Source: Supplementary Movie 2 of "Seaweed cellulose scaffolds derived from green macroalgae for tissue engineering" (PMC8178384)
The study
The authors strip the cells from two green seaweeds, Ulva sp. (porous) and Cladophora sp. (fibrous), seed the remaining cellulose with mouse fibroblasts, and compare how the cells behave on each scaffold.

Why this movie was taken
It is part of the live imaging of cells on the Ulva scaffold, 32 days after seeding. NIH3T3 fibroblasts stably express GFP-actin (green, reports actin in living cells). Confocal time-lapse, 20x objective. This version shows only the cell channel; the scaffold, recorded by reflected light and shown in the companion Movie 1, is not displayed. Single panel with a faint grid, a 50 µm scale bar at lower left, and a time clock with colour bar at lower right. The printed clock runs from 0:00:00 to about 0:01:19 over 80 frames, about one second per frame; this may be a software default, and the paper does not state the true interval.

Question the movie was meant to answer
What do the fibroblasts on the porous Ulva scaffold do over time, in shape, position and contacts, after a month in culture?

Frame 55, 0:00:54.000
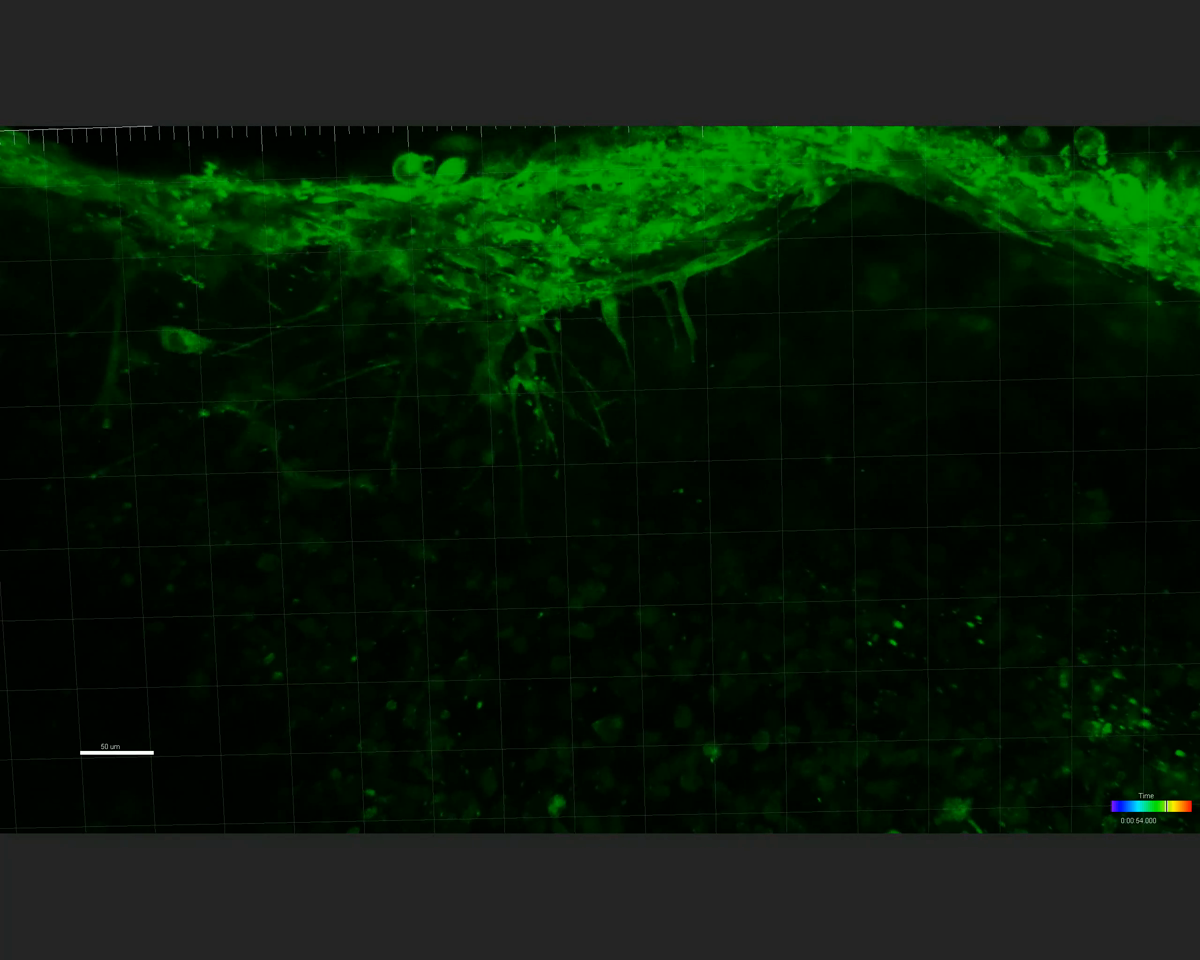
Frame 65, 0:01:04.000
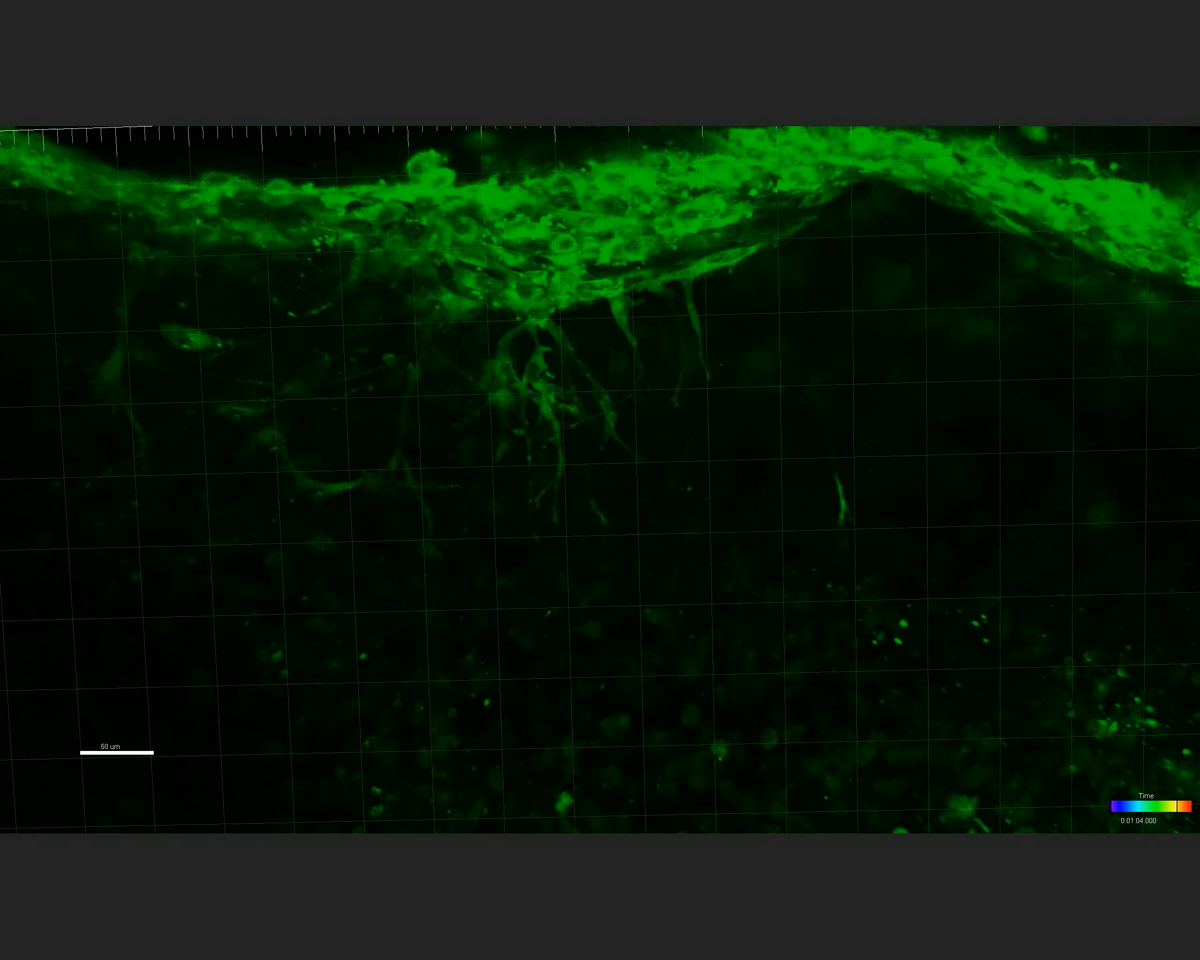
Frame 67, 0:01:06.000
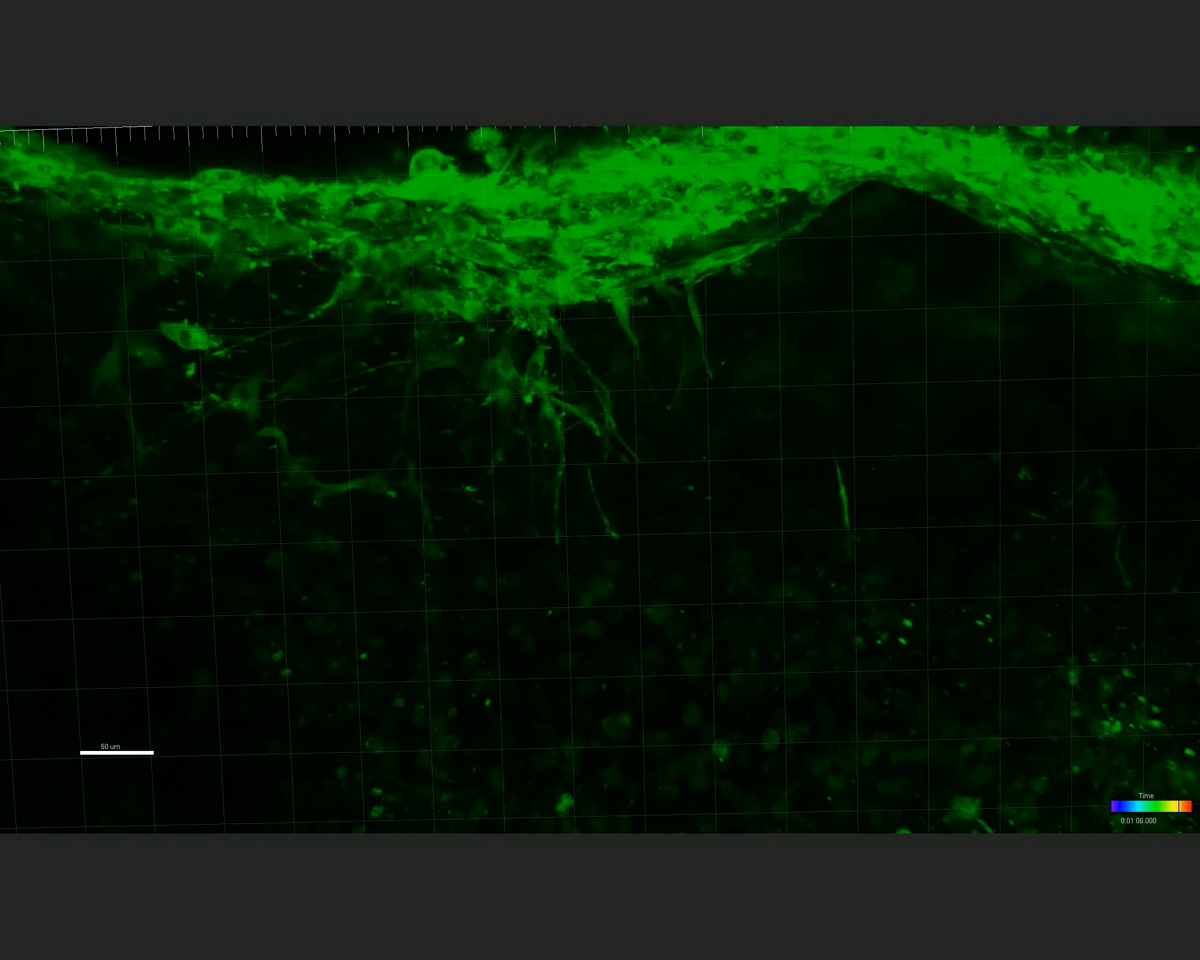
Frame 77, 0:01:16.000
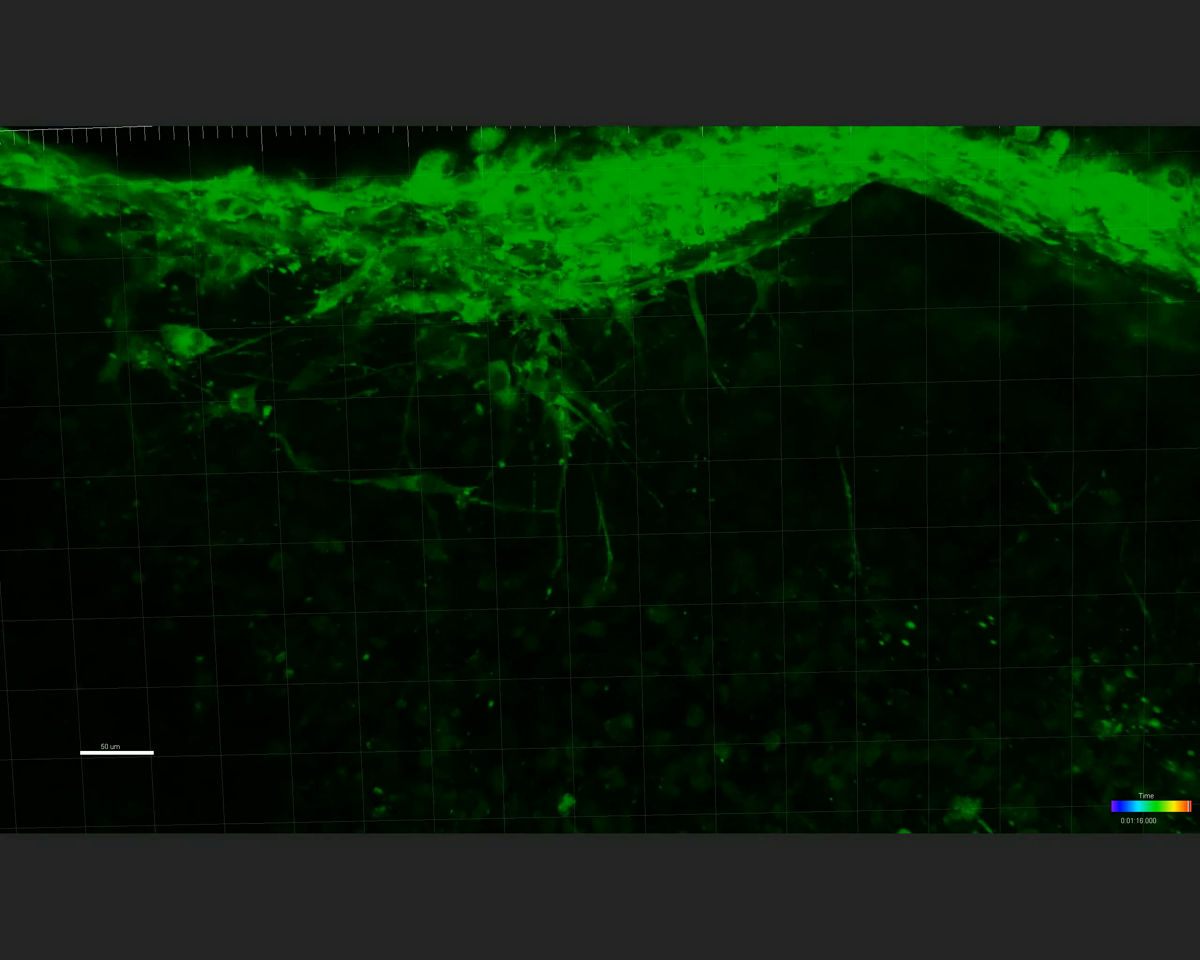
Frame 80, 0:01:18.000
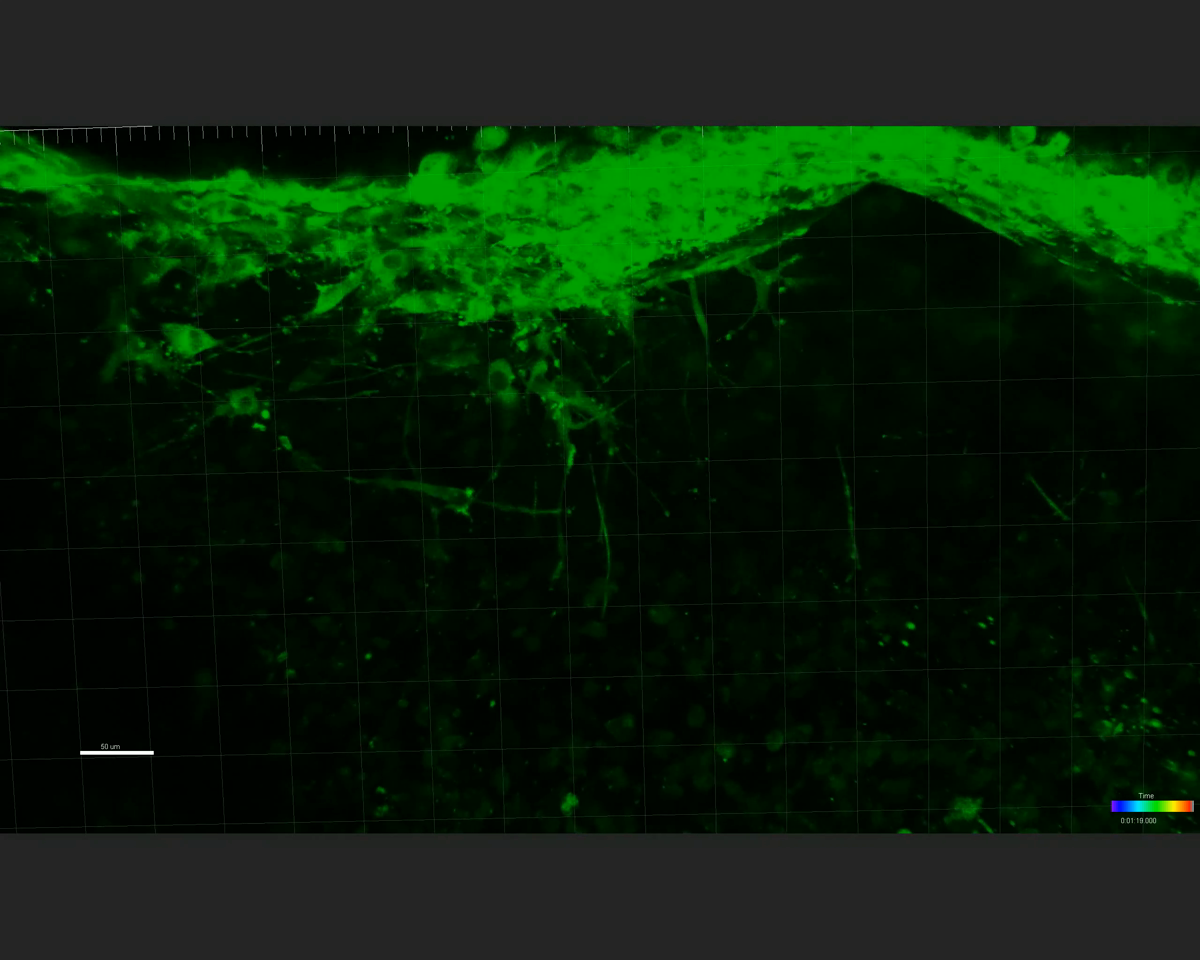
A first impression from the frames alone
A fibroblast lays out a long curved process first, and its body then slides along it behind an actin-rich swelling. Seen: a curved strand and broad arm build up over frames 48-64. A compact body becomes distinct within the strand only around frames 68-70, then moves about 40 µm along it by frame 77. The curved tail stays in place, and a ragged bright swelling forms ahead of the body. By frame 80 the body has closed on the swelling and the tail dims. Known: fibroblasts in 3D matrix can be dendritic, and migrating neurons advance a swelling in the leading process before the nucleus jumps forward. Inference: the cell may move in two strokes, process and swelling first, then the body pulled up, instead of by a broad lamella as on flat plastic. This is one cell in one optical section, so part of the body's appearance could be entry into focus.

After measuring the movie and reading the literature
A fibroblast reaches out, then slides along
In one cell on a seaweed-cellulose scaffold, a fibroblast appears to push out a thin arm first, pull in its broad rear and then slide most of its bright body about 60 µm along the arm, once, leaving its tail behind.

What cannot be tested comes first. There is no z-stack, no membrane or nuclear label, no myosin reporter or inhibitor and no known frame interval, so mechanism, cell identity of the strand and true speed remain open. Everything below rests on one cell and one cycle.

Brightened crops show a continuous, tapering strand containing a thick mass, with a thin process on the right and a curved tail on the left. The scaffold creeps rightward, so I measured its drift in the reflection channel of Movie 1, the same recording: about 20 px near the cell by frame 69, then about 1 px. Positions are drift-corrected along the strand.

The order of events is real for this cell. Between frames 65 and 75 the thin tip advances about 60 µm and meets another strand. Over frames 69-73 the bright body moves only 73 to 78 µm; by frame 78 it is at 115 µm and by frame 80 at about 139, the last two frames including actin at the front. The tail stays, thins and shows a gap in frame 80. Strand signal is near constant during the slide, so entry into focus explains it poorly, though it may contribute before frame 69.

Several measurements go against the first reading. The body does not emerge at frames 68-70: a thick mass is already there and its rear flare withdraws. The bright ruffles do not step forward as one swelling; the brightest one jumps between 93 and 177 µm, and the late one lies near a crossing strand. A dim oval, possibly the nucleus, already moves 67 to 86 µm over frames 69-73, so the pause is in the bright mass and not clearly in the nucleus. Actin is brighter behind that oval in 7 of 12 frames and ahead in 4, so neither swelling-first pulling nor rear pushing is established. Alternation was not seen.

The other recording repeats only half. In Movie 4 one cell grows a long process while its body creeps about 14 px, without a slide.

The best explanation is the ordinary cycle of an elongated mesenchymal cell. The chief rival is a body riding on another cell's process, as cancer cells do on fibroblasts. Release of the slide by contact with the neighbouring strand is one coincidence in time, with movement starting at or before arrival; I rate it low.

The paper reports long protrusions and migration and marks strands in Fig. 5C, but I found no description of this sequence. Stick-slip motion of elongated cells on lanes and fibres is known. Only the material is new.

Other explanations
1. Strand and body are different cells, one using the other's process as a rail (about 15%). For: the tail end lies near the left cell, the tip meets another strand, and cancer cells use fibroblast processes this way. Against: continuous taper, tail breaks after the body has left. No membrane label or z-stack. 
2. Focus or depth drift as the main cause (about 7%). For: large early drift, signal rise before frame 69. Against: ordered slide at near-constant signal with stable scaffold. 
3. Other or unexplained (about 3%). 
Mechanisms within the main explanation, not separate outcomes: neuron-like swelling-first movement (process-first supported; swelling-first and alternation not); rear pushing or nuclear piston (actin behind the oval in only 7 of 12 frames, front thin and ruffled rather than blunt). Neither can be decided without a nuclear label, myosin reporter or inhibitor.

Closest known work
NEAREST OPENED: PMC11062138 (keyword passages), review of mesenchymal cells on 1D lanes, tracking front, nucleus and back, with stick-slip and moving-oscillatory states and fibroblast 1D motion. Same: elongated front/body/back cycle. Differs: patterned flat lanes, many cells. What is left as new is only the setting: seaweed cellulose, a month in culture, one cell. 
PMC9982589 (keyword passages): stick-slip movement of glioma and carcinoma cells on suspended fibres; differs in cell type and fibre. 
PMC6158345 (keyword passages): review of 3D protrusion; nucleus pulled, pushed or carried; lobopodia. 
PMC5532600 (keyword passages): neuronal dilation or swelling, then nuclear elongation and movement, said not to occur in other migrating cell types; swelling-first is not established here. 
PMC6342997 (keyword passages): cancer cells on fibroblast protrusions; basis of the two-cell rival. 
PMC7490296, PMC11790904 (abstract openings only): neurons alternate leading-process extension and somal translocation. 
PMC6941913 could not be read.

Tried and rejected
Scaffold drift as the source of movement: rejected for frames 69-80. Peak-based body tracking before frame 59 and again at 61, 65 and 67: unreliable, the peak jumps to a neighbouring cell at path start. Automatic front and rear detection: unreliable, locks on fixed blobs and crossing strands near 95 and 126 µm; replaced by eye-read tips and path windows. Swelling as a steadily advancing structure: not supported. Oval consistently leading the brightest actin: held in 7 of 12 frames only, dropped as a headline. Body newly appearing at 68-70: rejected in favour of rear withdrawal. Full repeat in Movie 4: not found. Movie 1 versus 2 green difference: uninformative, scaffold grey fills the green channel.

